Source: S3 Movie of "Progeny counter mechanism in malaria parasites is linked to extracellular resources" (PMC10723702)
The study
The authors film single malaria parasites (Plasmodium falciparum and P. knowlesi) multiplying inside human red blood cells in culture. In this blood stage the nucleus divides several times before the cell is split into daughter cells (merozoites). They measure how long nuclear multiplication lasts and how many daughters form, to ask what controls the daughter number.

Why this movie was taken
It belongs to a check of the main assay, which used a tagged histone, with a different marker. Here P. falciparum strain 3D7 is stained with SPY555-Tubulin, a live dye for microtubules, in normal undiluted medium. Left: tubulin alone (grey). Right: brightfield with tubulin in magenta. Airyscan-processed confocal images, maximum projections of 13 slices 0.5 µm apart, one every 30 min for 14.5 h; clock in hours:minutes at top left. Each panel is about 12 x 12 µm.

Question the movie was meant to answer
How does the microtubule signal in one living parasite change over time, in shape, number and position, and can it be used to time nuclear multiplication and count daughter cells?

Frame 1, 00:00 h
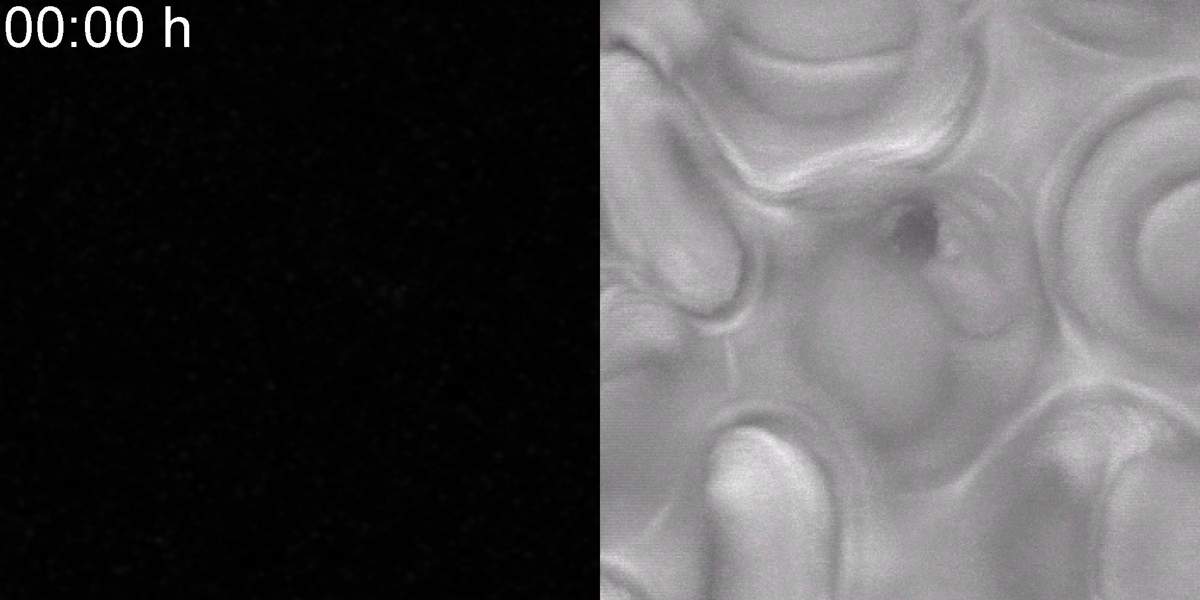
A single *P. falciparum* parasite is growing inside a human red blood cell, packed among neighbouring red cells with no obvious parasite. It feeds on haemoglobin and crystallises the released haem into haemozoin, the dark clump in its food vacuole. The parasite body appears to be the faintly outlined region beside this pigment, toward one side of the host cell, with much host cytoplasm still unoccupied.

From other work, blood-stage nuclei divide inside an intact nuclear envelope, with microtubules growing from a centriolar plaque embedded in it. A hemispindle, a fan of microtubules inside the nucleus, typically precedes the first bipolar mitotic spindle. Nuclei then divide repeatedly and asynchronously in shared cytoplasm, until a final segmentation builds merozoites, each with its own subpellicular microtubules. SPY555-Tubulin should therefore report first spindles, then daughter-cell cytoskeletons, which is why it might both time nuclear multiplication and count progeny.

For now the parasite has no distinct microtubule array: tubulin signal is near background, with only a few weak specks over its body. With its compact pigment, this fits a trophozoite that has probably not begun mitosis and still has one nucleus, although no DNA marker confirms that. Poor early dye uptake, or microtubules too few to detect, could also explain the darkness.

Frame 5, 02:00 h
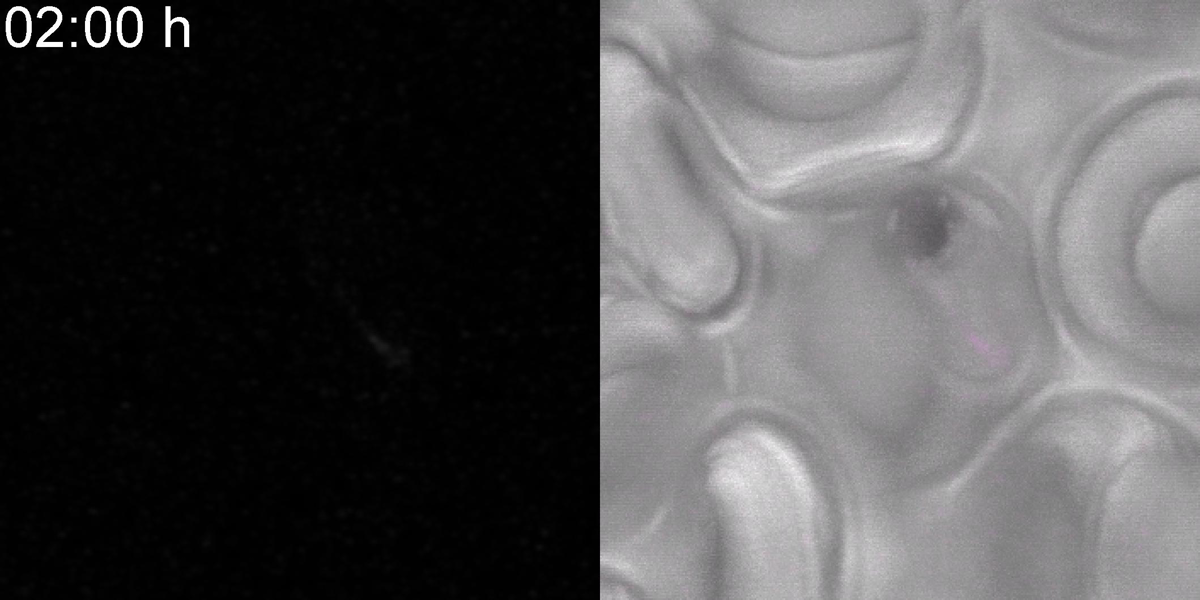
The parasite is now assembling its first recognisable microtubule array, probably an intranuclear hemispindle. The weak specks give way to a faint streak that is uneven at first, dimming at 01:00, then becomes a clear line by 01:30 and is strongest at 02:00. It has a brighter, slightly broader end away from the haemozoin and a fading tail toward it, about 2–3 µm in all. This asymmetry would fit microtubules fanning from one centriolar plaque, with the bright end possibly marking it, though no centriolar plaque or nuclear marker confirms this. A short bipolar spindle has not appeared, so a single nucleus before its first division remains the likeliest reading. Gradual dye uptake could add to the brightening but would not alone explain a line.

The parasite also extends into its host cell: its far margin lies nearly 1 µm farther from the pigment, consistent with trophozoite growth, although a change of shape could contribute.

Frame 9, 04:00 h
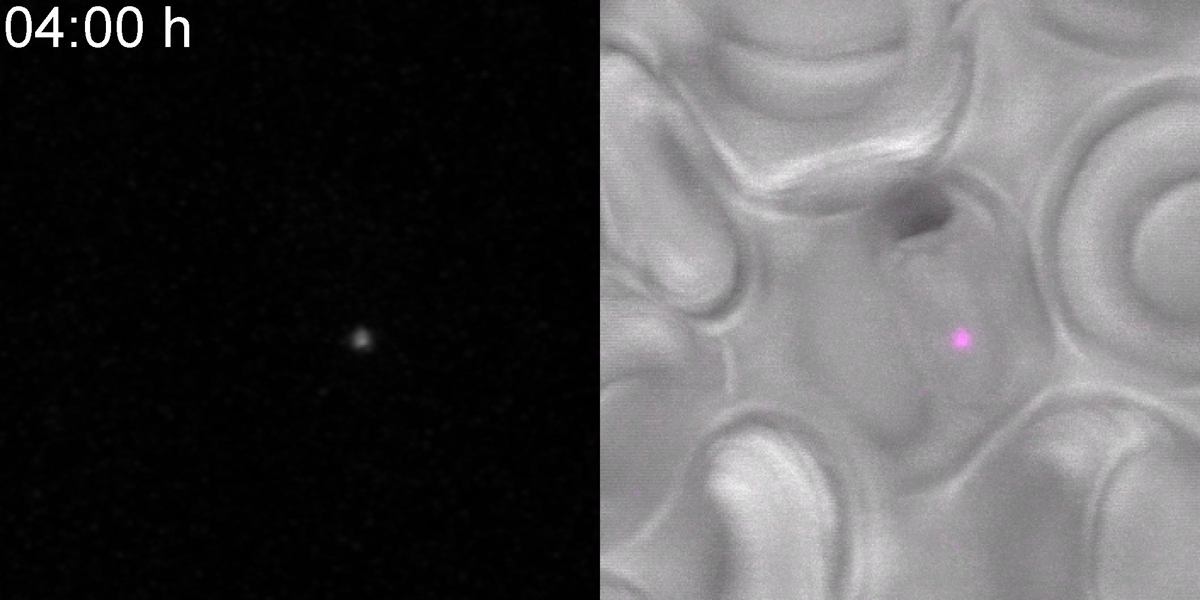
The parasite has probably entered its first mitosis: it takes down the long microtubule array and gathers tubulin into one compact structure, most likely an early intranuclear spindle. The array is still a straight line at 02:30. By 03:00 it is faint and hooked, with arms on both sides of a brighter bend, as if microtubules fanned from a focus along a curved nuclear envelope, which supports the hemispindle reading. By 03:30 only a spot about half a micrometre wide remains, nearer the parasite's middle, and it is clearly brighter at 04:00.

In other work, hemispindle collapse accompanies centriolar plaque duplication, and a short spindle then accumulates between the two plaques. The poles are not resolved here, and no division is visible. A rod turned end-on would also project as a spot, but the lost arms and continued brightening favour reorganisation. This switch, between 03:00 and 03:30, could therefore serve as a starting mark for timing nuclear multiplication.

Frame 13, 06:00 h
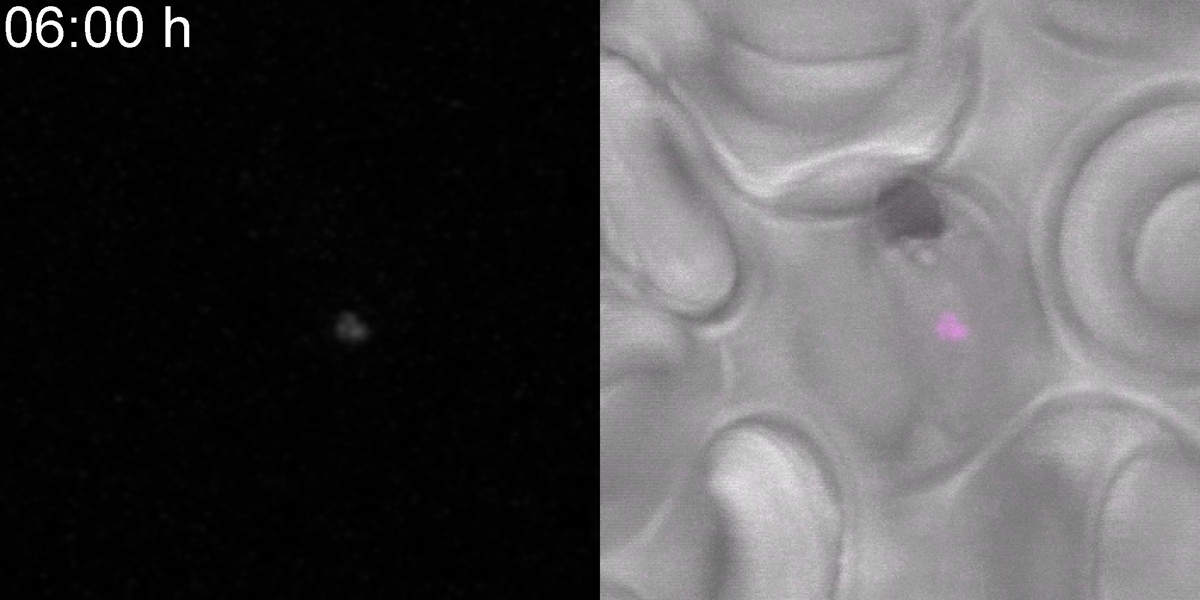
The parasite's tubulin focus does not simply stretch into a spindle. It opens into radiating microtubules and then gathers again, with no separated foci to prove a division. The focus dims and broadens slightly by 04:30. At 05:00 it becomes a faint spray of fibres about 2 µm long, mostly directed away from the haemozoin, and at 05:30 a fainter, star-like array around a weak centre. By 06:00 tubulin is compact again in a lumpy body about 0.6 µm wide, dimmer at its peak than the 04:00 spot but holding a similar total.

In other work, hemispindle collapse coincides with the onset of DNA replication and sister nuclei rebuild hemispindles after dividing (PMC10470535), while the first spindle stays compact for roughly 100–130 min before it extends (PMC10180636). The spray comes 1–2 h after the compaction, close to that schedule. The parasite may therefore have divided between frames, leaving sister nuclei whose hemispindles overlap in projection. Against this, all the tubulin stays in one small region, where separated plaques would be expected. A spindle extension that failed and contracted, or a hemispindle still remodelling, could give the same picture. The 03:00–03:30 compaction remains a reasonable mark for the start of the first nuclear cycle, but not for a completed division.

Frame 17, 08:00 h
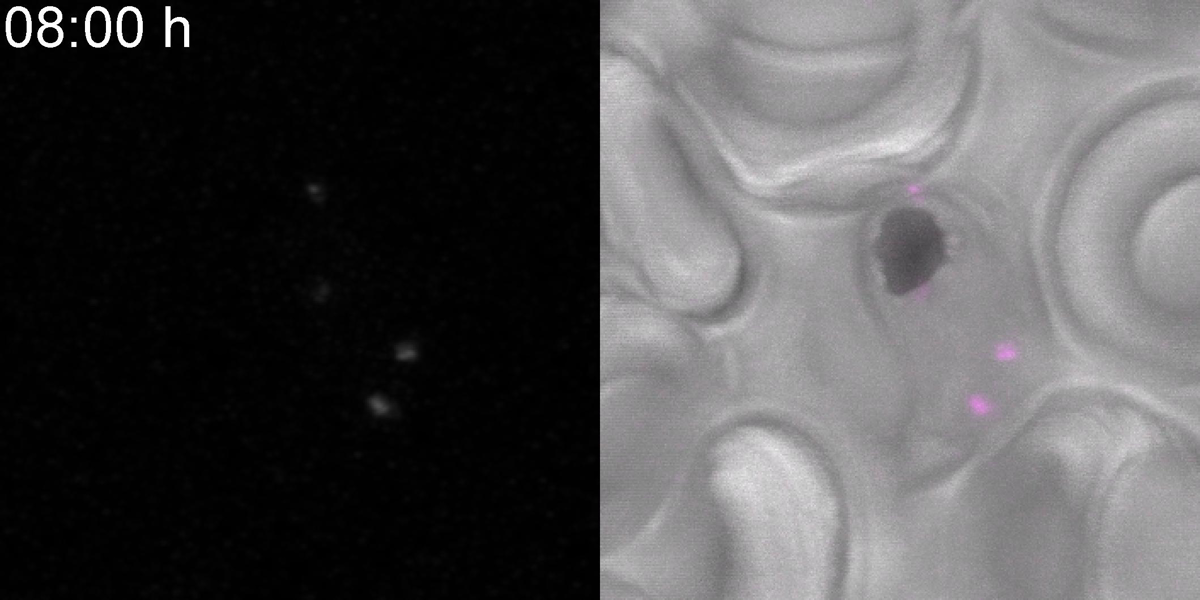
The parasite has almost certainly divided by now: a compact tubulin body elongates like an anaphase spindle, then gives way to separated microtubule foci. The lobed body brightens at 06:30, with two lobes about 0.3 µm apart, then stretches by 07:00 into a thin, dim line about 2.5 µm long, within the 1–5 µm measured for elongated spindles elsewhere (PMC10727503). By 07:30 that line is gone, leaving four weak foci. By 08:00 they are distinct, two brighter ones about 1.2 µm apart and two fainter ones flanking the haemozoin, about 2 µm apart. The pigment has meanwhile shifted inward from the host-cell edge.

These foci probably mark four nuclei, because their gaps exceed the roughly 0.56 µm of a mitotic spindle (PMC8473725), which makes two poles of one nucleus less likely. A single spindle at 07:00 could hardly produce four nuclei by 07:30; in this study's parasite with labelled nuclei, going from two nuclei to four took about 3 h. Either an earlier division was missed, perhaps around the 05:00 spray, with two spindles overlapping at 07:00, or two daughter nuclei duplicated and separated their plaques very early. Without a DNA marker this stays open, so tubulin may time division better than it counts nuclei.

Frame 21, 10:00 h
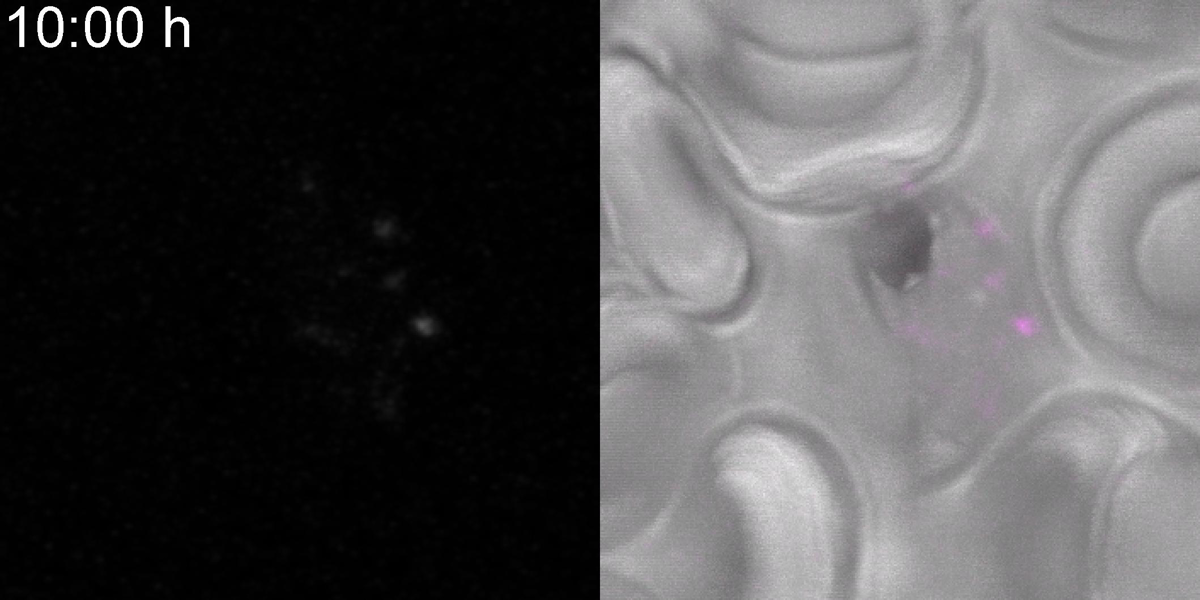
The parasite is probably dividing its nuclei again, now out of step with one another. Its four tubulin foci persist at 08:30, one slightly stretched. By 09:00 the parasite has extended a faint, roughly 3 µm line beside the haemozoin, where one of the four had been, consistent with an elongating anaphase spindle, while dimmer, short foci remain elsewhere. This line has broken up by 09:30 into part of a set of about six or seven weak foci. At 10:00 one focus is bright and compact, two or three are weaker, and others are diffuse, as expected if some nuclei are building spindles while others carry spread or disassembling microtubules.

One focus appears to elongate alone while the other three stay short and separate, as independent nuclei on their own clocks would, which strengthens the reading of four nuclei at 08:00. The step to six or seven foci would then be one or more of them dividing. Because microtubules keep assembling and disassembling, focus number still does not give nuclear number reliably, and sampling every 30 min can miss short divisions.

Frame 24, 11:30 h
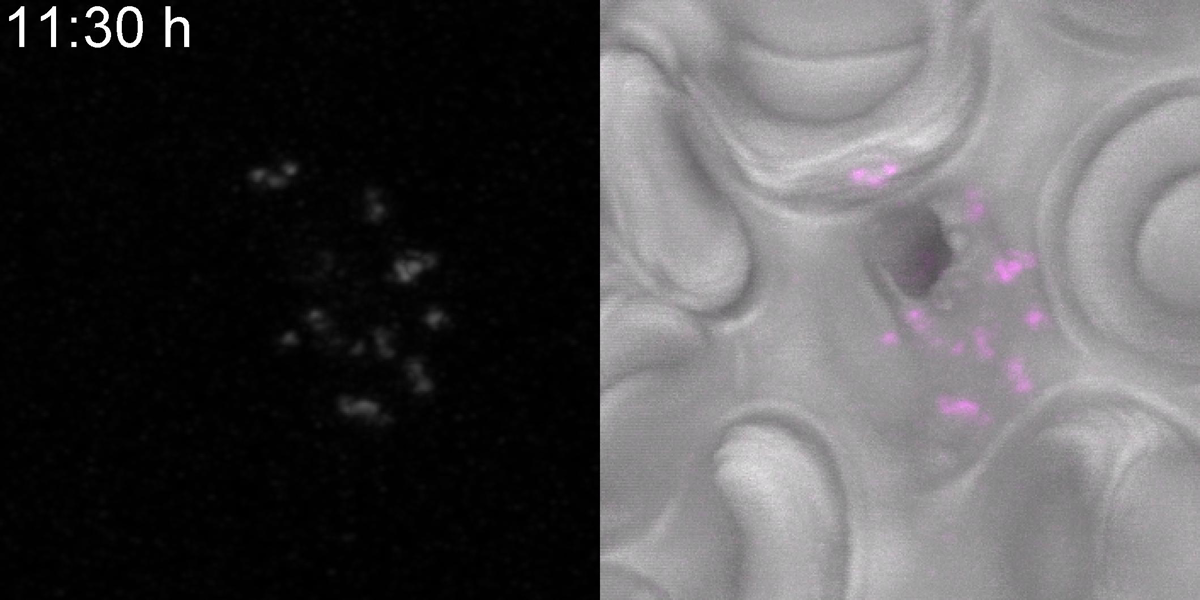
The parasite is now building microtubules at many sites at once, probably entering its last nuclear divisions or beginning to assemble daughter cytoskeletons. The bright 10:00 focus is lost by 10:30, when only weak, spread foci remain, some paired. By 11:00 about 11–13 clusters span the parasite, including a pair beyond the haemozoin, and by 11:30 nearly all have brightened in place, roughly doubling the total tubulin signal. Many are doublets about 0.3–0.5 µm apart or short bars up to 1 µm.

The doublets could be the poles of short spindles, or nascent subpellicular microtubules beside duplicated centriolar plaques. In other work, daughter organelles gather at the plaques while nuclei still divide, and plaques within one cell become nearly synchronous as segmentation begins (PMC10727503), so both may coexist. The shared brightening suggests a parasite-wide switch, unlike the uneven foci at 10:00, though it does not prove synchronous mitosis.

The haemozoin is still one clump and no merozoite boundaries are visible, so segmentation is not established and these clusters cannot yet be counted as daughters.

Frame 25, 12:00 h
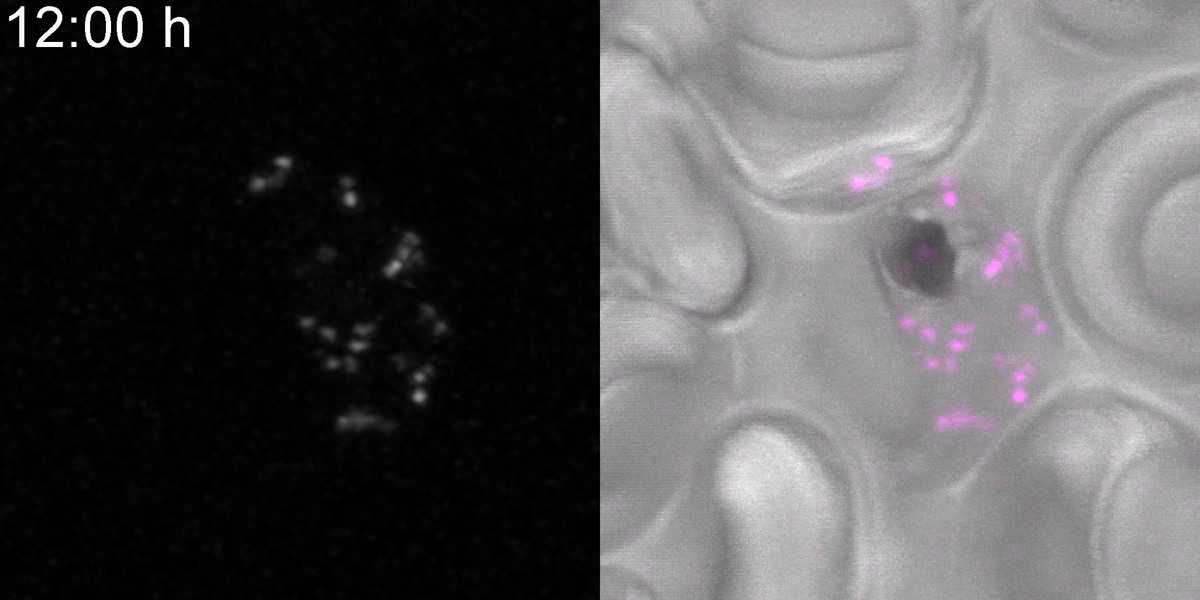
The parasite is probably carrying its last nuclear divisions forward, with the microtubule sites resolving into paired, compact foci. The blurred clusters of 11:30 have sharpened into roughly 20–22 foci, most of them in pairs about 0.3–0.6 µm apart, the scale of a mitotic spindle (about 0.56 µm, PMC8473725). The single focus near the parasite's outer edge is now two, and the patchy group beside the haemozoin now reads as three pairs. The two foci beyond the pigment are joined by a faint bridge, and a bar about 1 µm long persists at the opposite end, as expected if some spindles still connect their poles.

This similar change at many sites supports a parasite-wide switch, and the bridge favours spindles there. Isolated pairs could instead be duplicated centriolar plaques or young subpellicular microtubules.

The pairs number about ten or eleven, close to the 11–13 clusters of 11:00. If each pair is one dividing nucleus, 20–22 daughters would follow, but that is a guess. The haemozoin is still one clump and no merozoite boundaries are visible.

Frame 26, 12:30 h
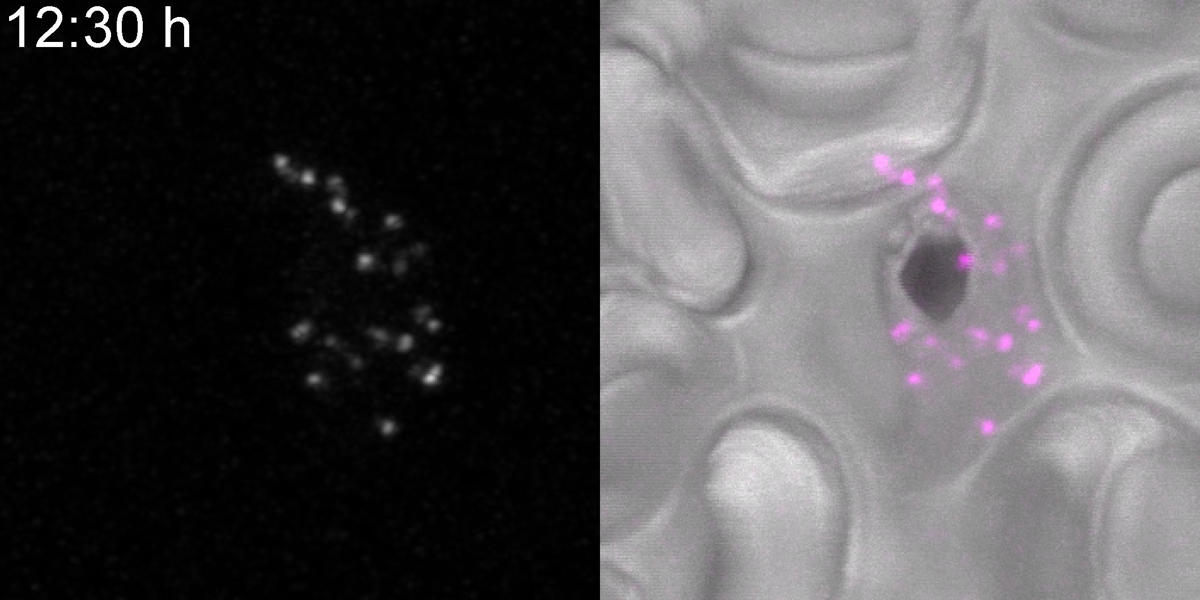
The parasite is probably finishing its last nuclear divisions: tight pairs are opening into compact, more evenly spread microtubule foci. Typical spacing between neighbours grows from about 0.4 to 0.6 µm, as expected if spindles disassemble and sister poles move apart. The two foci beyond the haemozoin are still joined by a faint bridge much like that at 12:00, so at least one spindle-like link probably persists. The total, roughly 19–22, has not risen since 12:00, so the parasite shows no new doubling of microtubule sites, in keeping with pairs resolving into separate nuclei.

The 1 µm bar complicates this. One bright spot remains near its place, where a completed anaphase should leave two; its partner may have dimmed or moved, or the bar may have shortened or turned end-on. Individual fates cannot be traced across 30 min.

The haemozoin looks compact and sharp-edged, but it looked similarly compact at 08:00, so turning or focus explains this as well as condensation of the food vacuole. Because no merozoite boundaries are visible, these foci give only a provisional daughter count.

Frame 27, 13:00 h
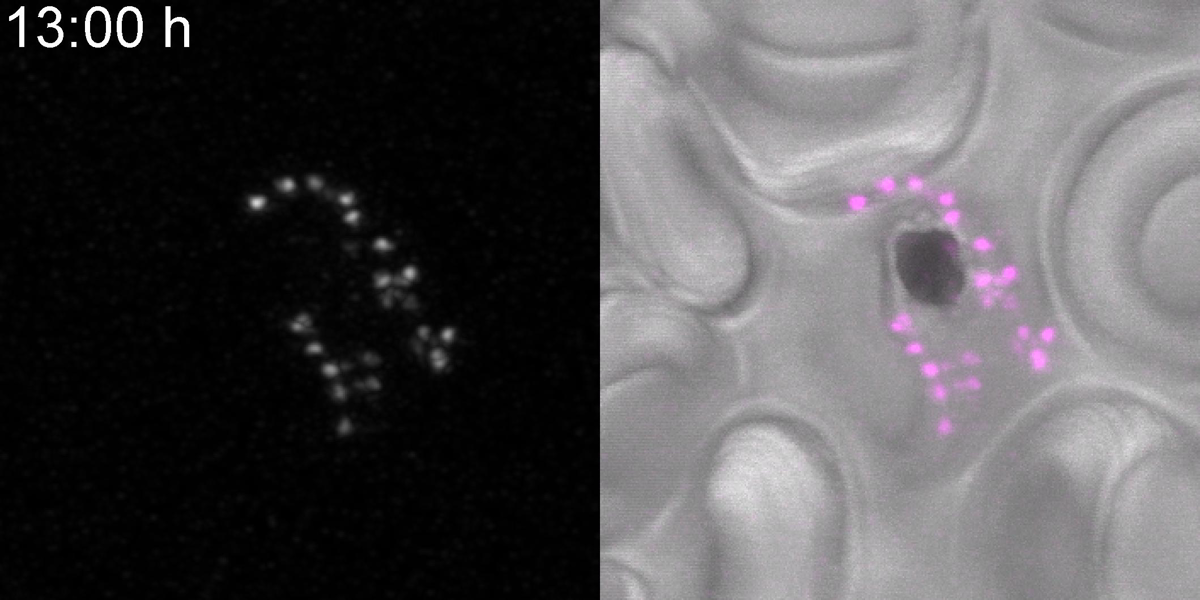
The parasite has probably moved from nuclear division into organising its daughters, with its microtubule foci now arranged in ordered rows. Five foci form an arc beyond the haemozoin, and five or six make a second row on its other side. Within the rows most are compact, similar in size and about 0.4–0.7 µm apart, while tighter groups remain along the far flank. The bridge beyond the haemozoin has gone, and no long spindle is evident.

In other work, dividing nuclei are anchored through their centriolar plaques to the parasite surface, where each merozoite's apical end and subpellicular microtubules then form (PMC10727503). Rows would fit such sites along curved membrane seen partly edge-on. The pigment's outline has also changed, so rotation or reshaping of the parasite could contribute.

The total, roughly 20–24, is within counting error of 12:00 and 12:30, which supports a plateau. Tubulin is becoming a better daughter counter, although a few weak or doubled foci remain ambiguous and no merozoite boundaries are visible.

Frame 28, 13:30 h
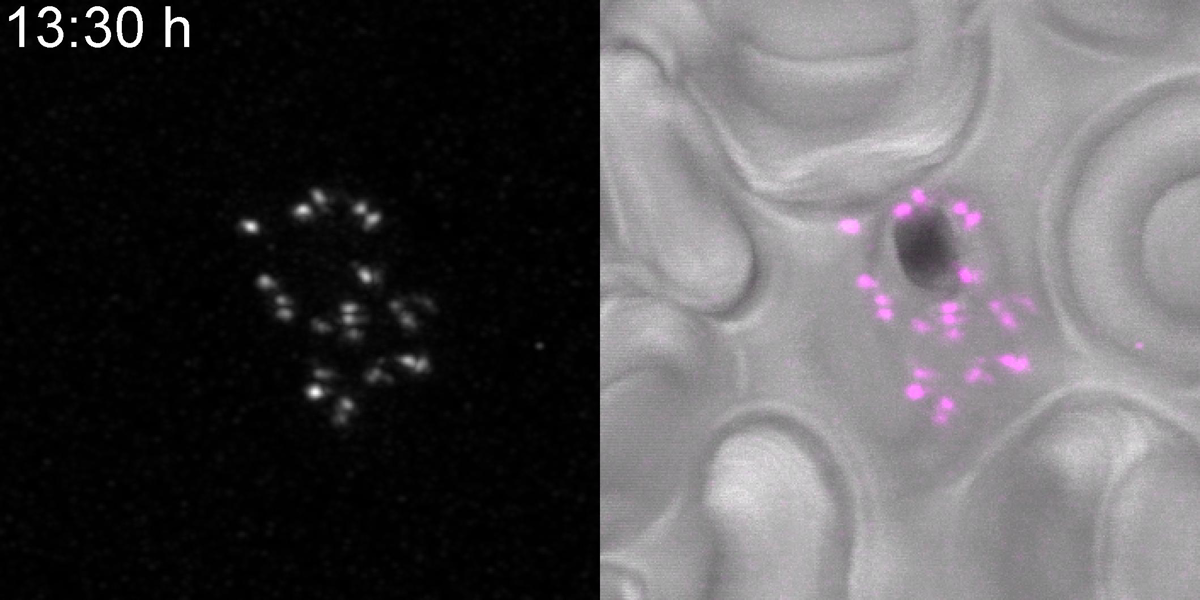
The parasite is probably past nuclear division and is rearranging its daughter-forming sites while their number holds: I count roughly 21–23 microtubule foci, within error of 13:00. The five-focus arc beyond the haemozoin persists, regrouped as one single and two pairs, but the second row has broken up and its foci are now spread more widely around and below the pigment.

Many foci lie 0.25–0.4 µm apart, and several at the far flank are short bars or a small V. These could be short subpellicular microtubules seen side-on, as daughters start to form at the parasite surface. Close pairs could instead be neighbouring daughters overlapping in projection, or a few late, short spindles. No long spindle links them.

The haemozoin is narrower and softer-edged, so the parasite may have turned or reshaped. The 13:00 rows were therefore a passing arrangement or view, weak evidence for fixed anchoring. The plateau remains the better support for a daughter count of about 20, though merozoite boundaries are still not visible.

